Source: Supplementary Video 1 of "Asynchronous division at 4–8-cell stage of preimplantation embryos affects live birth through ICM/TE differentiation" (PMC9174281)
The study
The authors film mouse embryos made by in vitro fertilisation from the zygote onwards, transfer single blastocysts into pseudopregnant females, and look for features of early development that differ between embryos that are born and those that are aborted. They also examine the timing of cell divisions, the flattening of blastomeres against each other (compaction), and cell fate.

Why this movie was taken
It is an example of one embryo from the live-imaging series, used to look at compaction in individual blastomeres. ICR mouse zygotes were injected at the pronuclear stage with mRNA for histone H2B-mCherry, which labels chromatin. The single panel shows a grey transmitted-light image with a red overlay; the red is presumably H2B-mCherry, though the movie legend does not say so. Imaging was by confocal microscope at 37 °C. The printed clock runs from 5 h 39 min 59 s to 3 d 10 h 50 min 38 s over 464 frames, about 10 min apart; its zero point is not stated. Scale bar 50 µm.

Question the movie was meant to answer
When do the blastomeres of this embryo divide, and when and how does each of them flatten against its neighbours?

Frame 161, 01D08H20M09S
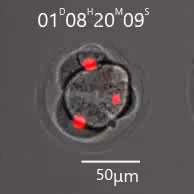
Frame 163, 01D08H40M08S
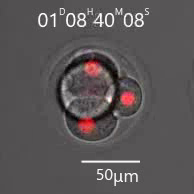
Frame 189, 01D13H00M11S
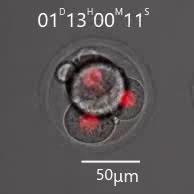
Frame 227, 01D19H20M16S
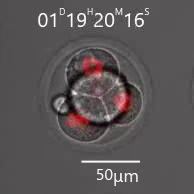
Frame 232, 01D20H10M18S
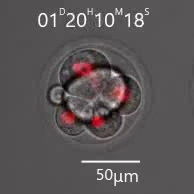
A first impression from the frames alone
The delay looks like one long cycle rather than an inherited slow pace. The late blastomere spends about 17 h between its birth near 1 d 08:20 and its division at 2 d 01:20, against about 11.5-12.5 h for its cousins. Its probable daughters then divide at 13:10 and 14:40, after about 12-13 h. That overlaps the roughly 10-13 h inferred for other eight-cell blastomeres. The lineage therefore keeps its lag but does not seem to accumulate more. A transient checkpoint stop or replication problem in one cycle fits better than a permanently slow clone. Daughter assignment is probable, not certain.

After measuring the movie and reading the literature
One slow cell cycle, not visibly inherited
In one mouse embryo, one of four cells took 17 hours to divide while the others took about 12, but the two nuclei followed from it divided after about 12 and 13 hours, within the range of the three cousin cells that could be timed.

The first reader's timing holds up; the named cause cannot be tested here. This is one embryo, and there is no replication marker, damage marker or second movie.

At the second cleavage the two-cell blastomeres divide at frames 159 and 161. Of the four products, the bottom cell divides at 230 and the top at 234. The deep sister of the late cell seems to divide by about 235-237, judged from dim spots. The right-hand cell waits until 263. Its cycle is 17.0 h against 11.8, 12.5 and about 12.3 h. Its chromatin condenses only at about 257-258, so mitosis takes about an hour and the excess lies in interphase.

The weak point was the identity of the daughters. They divide at 334 and 343, giving 11.8 and 13.3 h. Varying the tracker settings left both tracks on these nuclei in 54 of 54 runs, and the cousin tracks were equally stable. That test also exposed a weakness. At 287-289 the embryo rotates, and daughter A fades and shifts next to a dim neighbour. Nearest match favours A, but only daughter B is firm.

Three of six cousins could be timed: 9.8, about 10.8 and 14.0 h. Both daughters lie inside that range and well below the roughly 16 h expected from inheriting the mother's 1.39-fold slowing. Strong inherited slowing is therefore unlikely in this embryo. Mild slowing is not excluded: both daughters are slower than two of the three cousins, they average about 9% longer, and the lag goes from 5.0 to 6.1 h.

Random variation is the simplest cause. Checkpoint delay is possible, since DNA damage slows mouse cleavage, but nothing here favours it. The late cell also looks smaller, about 43 against 47 µm across, from partial arcs in one plane. In human two-cell embryos the smaller cell divides later, though size difference and delay did not correlate.

The source paper covers most of the biology: durations per blastomere, third-duration asynchrony tied to abortion and delayed compaction, and no significant correlation between third and fourth asynchrony. With CV 0.155-0.18 this embryo falls on the asynchronous side of its 0.15 cutoff, narrowly by one formula. I found no account there, or in my searches, of mother and daughter cycles within a delayed mouse lineage. What is new is that lineage detail, n = 1. The decisive test is mother-daughter regression across the authors' 65 tracked embryos.

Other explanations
1. Random cycle-to-cycle variation (the authors suggest fluctuating cell-cycle gene expression): about 50% as cause of the long cycle. For: third and fourth CV not significantly correlated (Fig 3e, P=0.16); 1 of 3 cousins also took 14.0 h. Against: 17 h is well outside the other three.

2. DNA damage, replication stress or G2 delay: about 20%, untested. For: delay in interphase; induced damage slows mouse cleavage. Against: nothing in this movie points to it; micronuclei and lagging chromatin were not scored and could not be at this resolution.

3. Smaller cell after unequal second cleavage: about 15% as contributor. For: apparent volume about 0.73-0.78 of two others; smaller human two-cell blastomeres divide later. Against: partial arcs in one plane; in that study size difference and delay did not correlate (R=0.04); the daughters would also stay small.

4. Mildly heritable slow clone: about 30%. For: lag 5.0 to 6.1 h, daughters about 9% above the cousin mean. Against: both lie inside the cousin range, below the 14.0 h cousin.

5. Wrong identity: under 5% for the mother, about 5% for daughter B, about 15% for daughter A because of the neighbour at 287-289.

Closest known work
Nearest: PMC9174281 (source, opened). Same: cell-by-cell durations, third-division asynchrony, no significant third-fourth correlation. Left as new: a mother and her two daughters followed inside one delayed lineage, n = 1.
- PMC5081708 (opened at passages): human blastomere cycles and genealogies to 16 cells; asynchrony appears in cycle 3 and increases in cycle 4. Passages seen do not test recovery after one long cycle.
- PMC6972754 (opened at passages): H2B-mCherry imaging of segregation errors; no mother-daughter cycle lengths in those passages.
- PMC8998204 (opened at passages): induced DNA damage delays mouse cleavage. Mechanistic lead only.
- PMC11151110 (opened at passages): bigger human two-cell blastomere divides first; size difference and delay uncorrelated.
- PMC12685296 (opened at passages): asynchronous polarisation in mouse; not cycle length.
- PMC5563281 (abstract only): Aurora kinase levels alter mitotic speed; here the excess is interphase.

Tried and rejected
- Wrong daughters: not supported for B; possible for A at 287-289.
- Late cell held in mitosis: rejected, about 1 h of 17 h.
- Repeated or spliced frames: no near-identical consecutive frames found.
- Fading: red falls late in the movie, and with depth it prevents timing of 3 of 6 cousins.
- Nuclear area or intensity as a replication read-out: not usable with depth and compression.
- Size as the main cause: only a lead; partial arcs, and the top cell was fitted in only 2 frames.

